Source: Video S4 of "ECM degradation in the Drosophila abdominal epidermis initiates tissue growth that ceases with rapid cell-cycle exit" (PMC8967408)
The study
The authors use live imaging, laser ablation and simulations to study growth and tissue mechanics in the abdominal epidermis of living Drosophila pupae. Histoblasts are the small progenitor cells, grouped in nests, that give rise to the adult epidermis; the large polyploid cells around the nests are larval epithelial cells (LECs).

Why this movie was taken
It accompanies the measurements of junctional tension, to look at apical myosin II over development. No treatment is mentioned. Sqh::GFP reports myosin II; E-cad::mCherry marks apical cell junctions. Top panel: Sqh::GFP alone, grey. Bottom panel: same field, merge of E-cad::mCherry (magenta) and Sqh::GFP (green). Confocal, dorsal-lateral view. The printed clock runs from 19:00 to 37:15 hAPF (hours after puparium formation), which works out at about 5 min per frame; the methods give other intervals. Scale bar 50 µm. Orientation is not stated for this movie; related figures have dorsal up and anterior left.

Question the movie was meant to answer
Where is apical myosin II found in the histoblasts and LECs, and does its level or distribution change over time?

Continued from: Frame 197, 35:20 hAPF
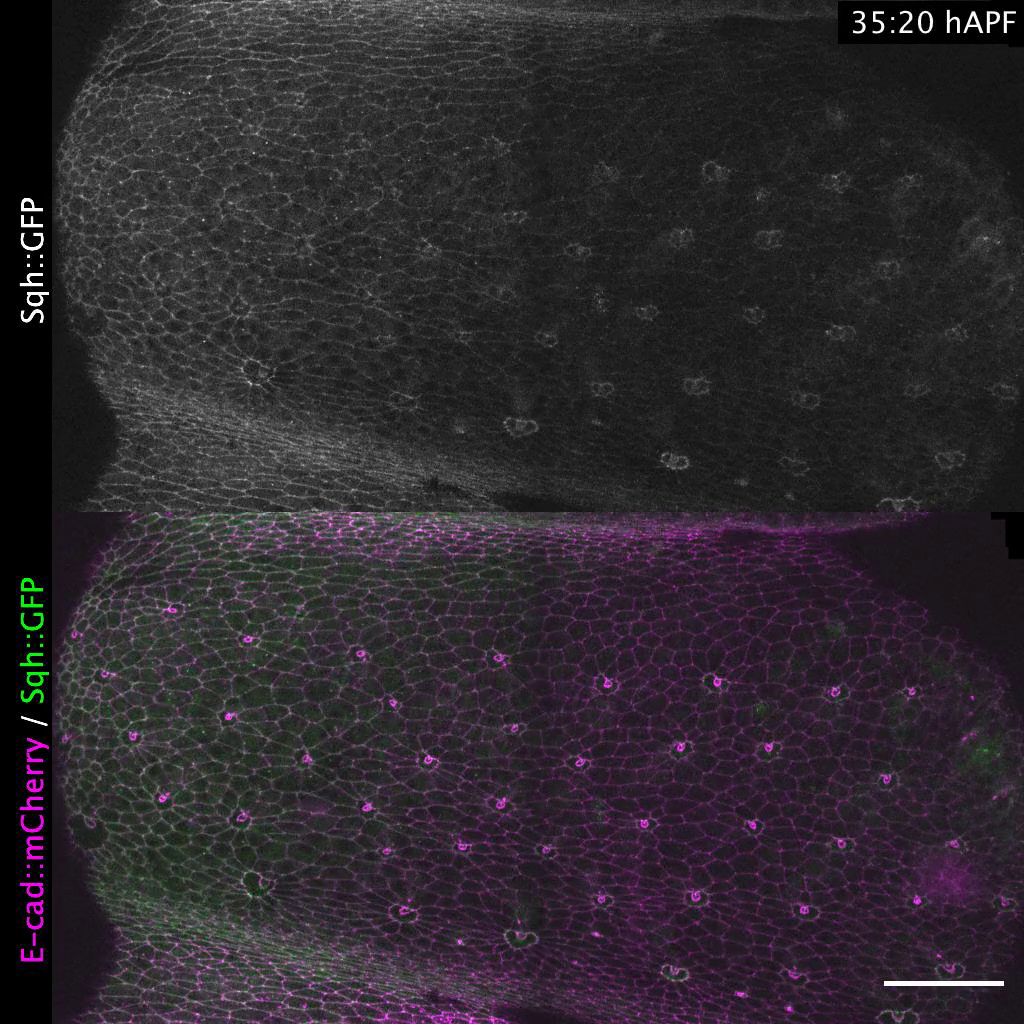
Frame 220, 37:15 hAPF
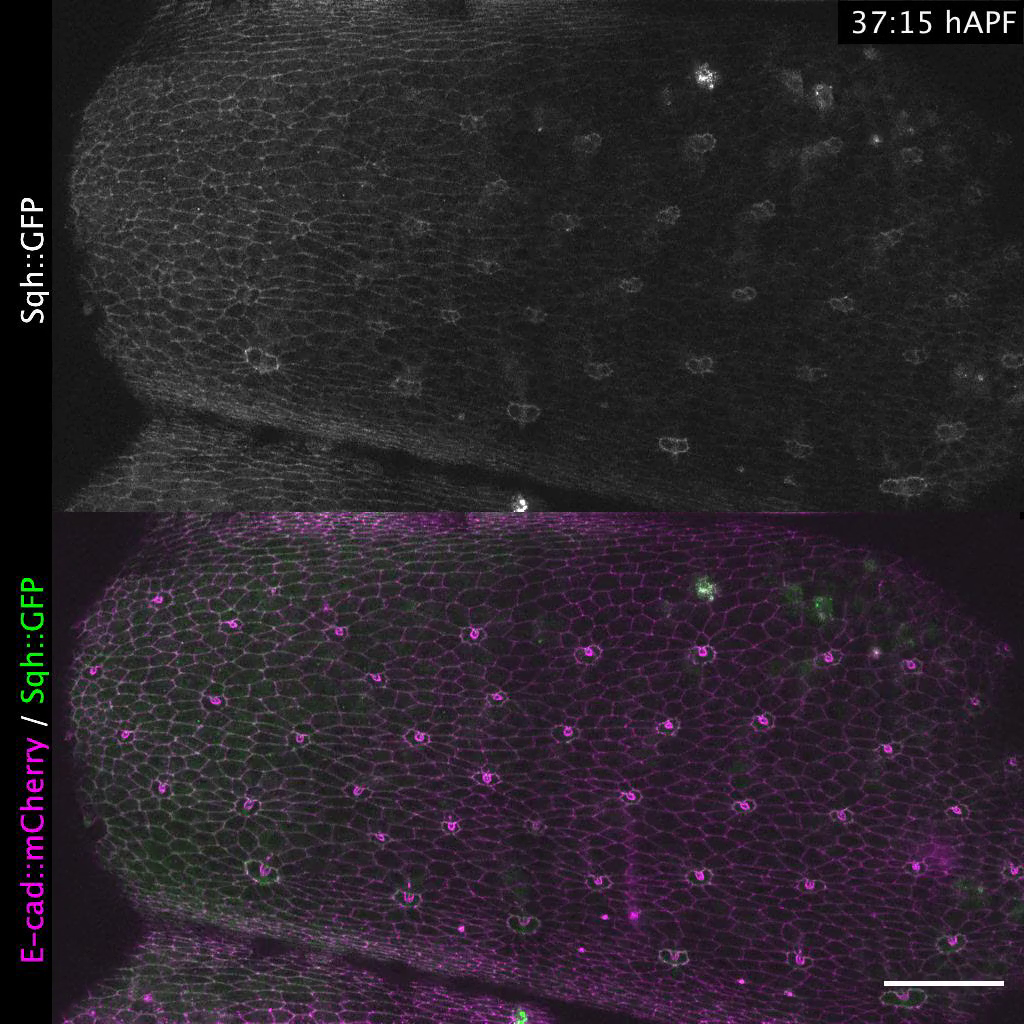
The histoblast sheet is now probably folding at a segmental groove, while its expansion nearly stops. Small gaps in signal along the narrow-cell band lengthen after 36:35 and join into a nearly continuous dark line by 37:15. Junctions on both flanks remain intact and no Sqh cable lines it, so cells have probably dipped out of focus rather than torn apart. This supports placing the band near a segment edge. Its Sqh also dims, perhaps because tissue is sinking.

Matched sensory clusters separate by only about 4% across the band's direction and hardly at all along it. Around the largest cluster the Sqh ring becomes two-lobed about a more central E-cad element, while the spoke-like junctions of its neighbours persist, suggesting continued shaft and socket shaping. Bright granular Sqh bodies reappear over intact epithelium, some only briefly; these are probably haemocytes carrying debris.

Across the movie, strong junctional Sqh marks LECs and peaks as they close. Histoblast Sqh is weaker, falls until about 26:30 and then stays low, apart from the front, the seam, the band and sensory organs, with no tissue-wide rise.

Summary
The abdominal epidermis replaces its larval cells without opening, because E-cadherin joins histoblasts and LECs into one sheet and LECs mostly leave singly. At 19:00 hAPF, a packed histoblast nest, probably an anterior and a posterior nest already joined along a seam, sits among LECs whose borders are rich in Sqh. From the first minutes, LECs shrink inside intense Sqh rings and close into star-shaped or linear junctions, which later fade. This fits actomyosin-driven apical constriction; in one pair of LECs the apex visibly closes before the body turns granular, although basal exit is not visible. Rounded histoblasts are probably dividing, and become rare by 30:40. The nest spreads into the vacated space. Histoblast patches meet by 26:00, the main larval front is overtaken by 28:20, and the last recognisable LECs disappear around 30:30. Granular bodies are probably cleared by haemocytes, which other work shows engulf LECs. As LECs vanish, histoblasts enlarge and presumed sensory organs move apart. That spreading is greatest from 30:40 to 33:00 (about 40% across the narrow-cell band's direction, 13% along it), slower to 35:20 (12% and 5%) and nearly over by 37:15, when tissue probably folds at a segmental groove. Flattening may exaggerate it.

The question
Largely answered for location, partly for level. LEC borders carry strong Sqh above a diffuse cytoplasmic pool and keep that contrast until they leave, with local peaks as cells close. Histoblasts carry weaker junctional Sqh, with scattered apical foci at 19:00. It is clearer near the advancing front, in long aligned junctions at 28:20, and in the narrow-cell band and sensory-organ rings at 33:00. Elsewhere, displayed histoblast Sqh in the nest centre falls by nearly half between 19:00 and about 26:30, then stays nearly level, with no tissue-wide rise. E-cad signal also drops steeply before about 23:00, so bleaching, depth or curvature may account for part of the early fall. From 23:40 to 26:30 E-cad holds almost steady while Sqh falls a further fifth, so a real, modest decline is likely then. Tiling limits regional comparison, and tension cannot be read from Sqh abundance; other work finds junctional myosin unchanged after ablation (PMC10022687).

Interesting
1. Histoblast contact seems neither necessary nor immediately sufficient for LEC removal. LECs inside the larval sheet close from about 19:40, while an encircled pair survives past 28:20. I am confident of this pattern. Removal timing may depend on LEC state, since loss of EGFR-ERK activity speeds LEC death (PMC11472926), or on identity, since that pair came from a high-Sqh band and a row of LECs is known to persist at the segment boundary (PMC3314956). Tracking LECs with caspase, ERK and compartment reporters, or blocking histoblast division, could test this.

2. LEC mCherry granules largely disappear: they cover about 40% of the larval sheet at 19:00 and under 10% by 23:40, with the remainder often clumped beside dark nuclei. This could reflect lysosomal or autophagic remodelling before removal, or simply bleaching. The loss is clear, but its meaning is a guess. Lysosome and Atg8 markers, a lower laser dose, and LEC-specific Atg knockdown could test it.

3. Sqh rings around presumed sensory organs sharpen after 33:00, and the largest becomes two-lobed by 37:15. Local myosin may shape shaft and socket cells. The rings are clear, their function uncertain. Cell-type markers, ring ablation and lineage-specific myosin knockdown could test this.

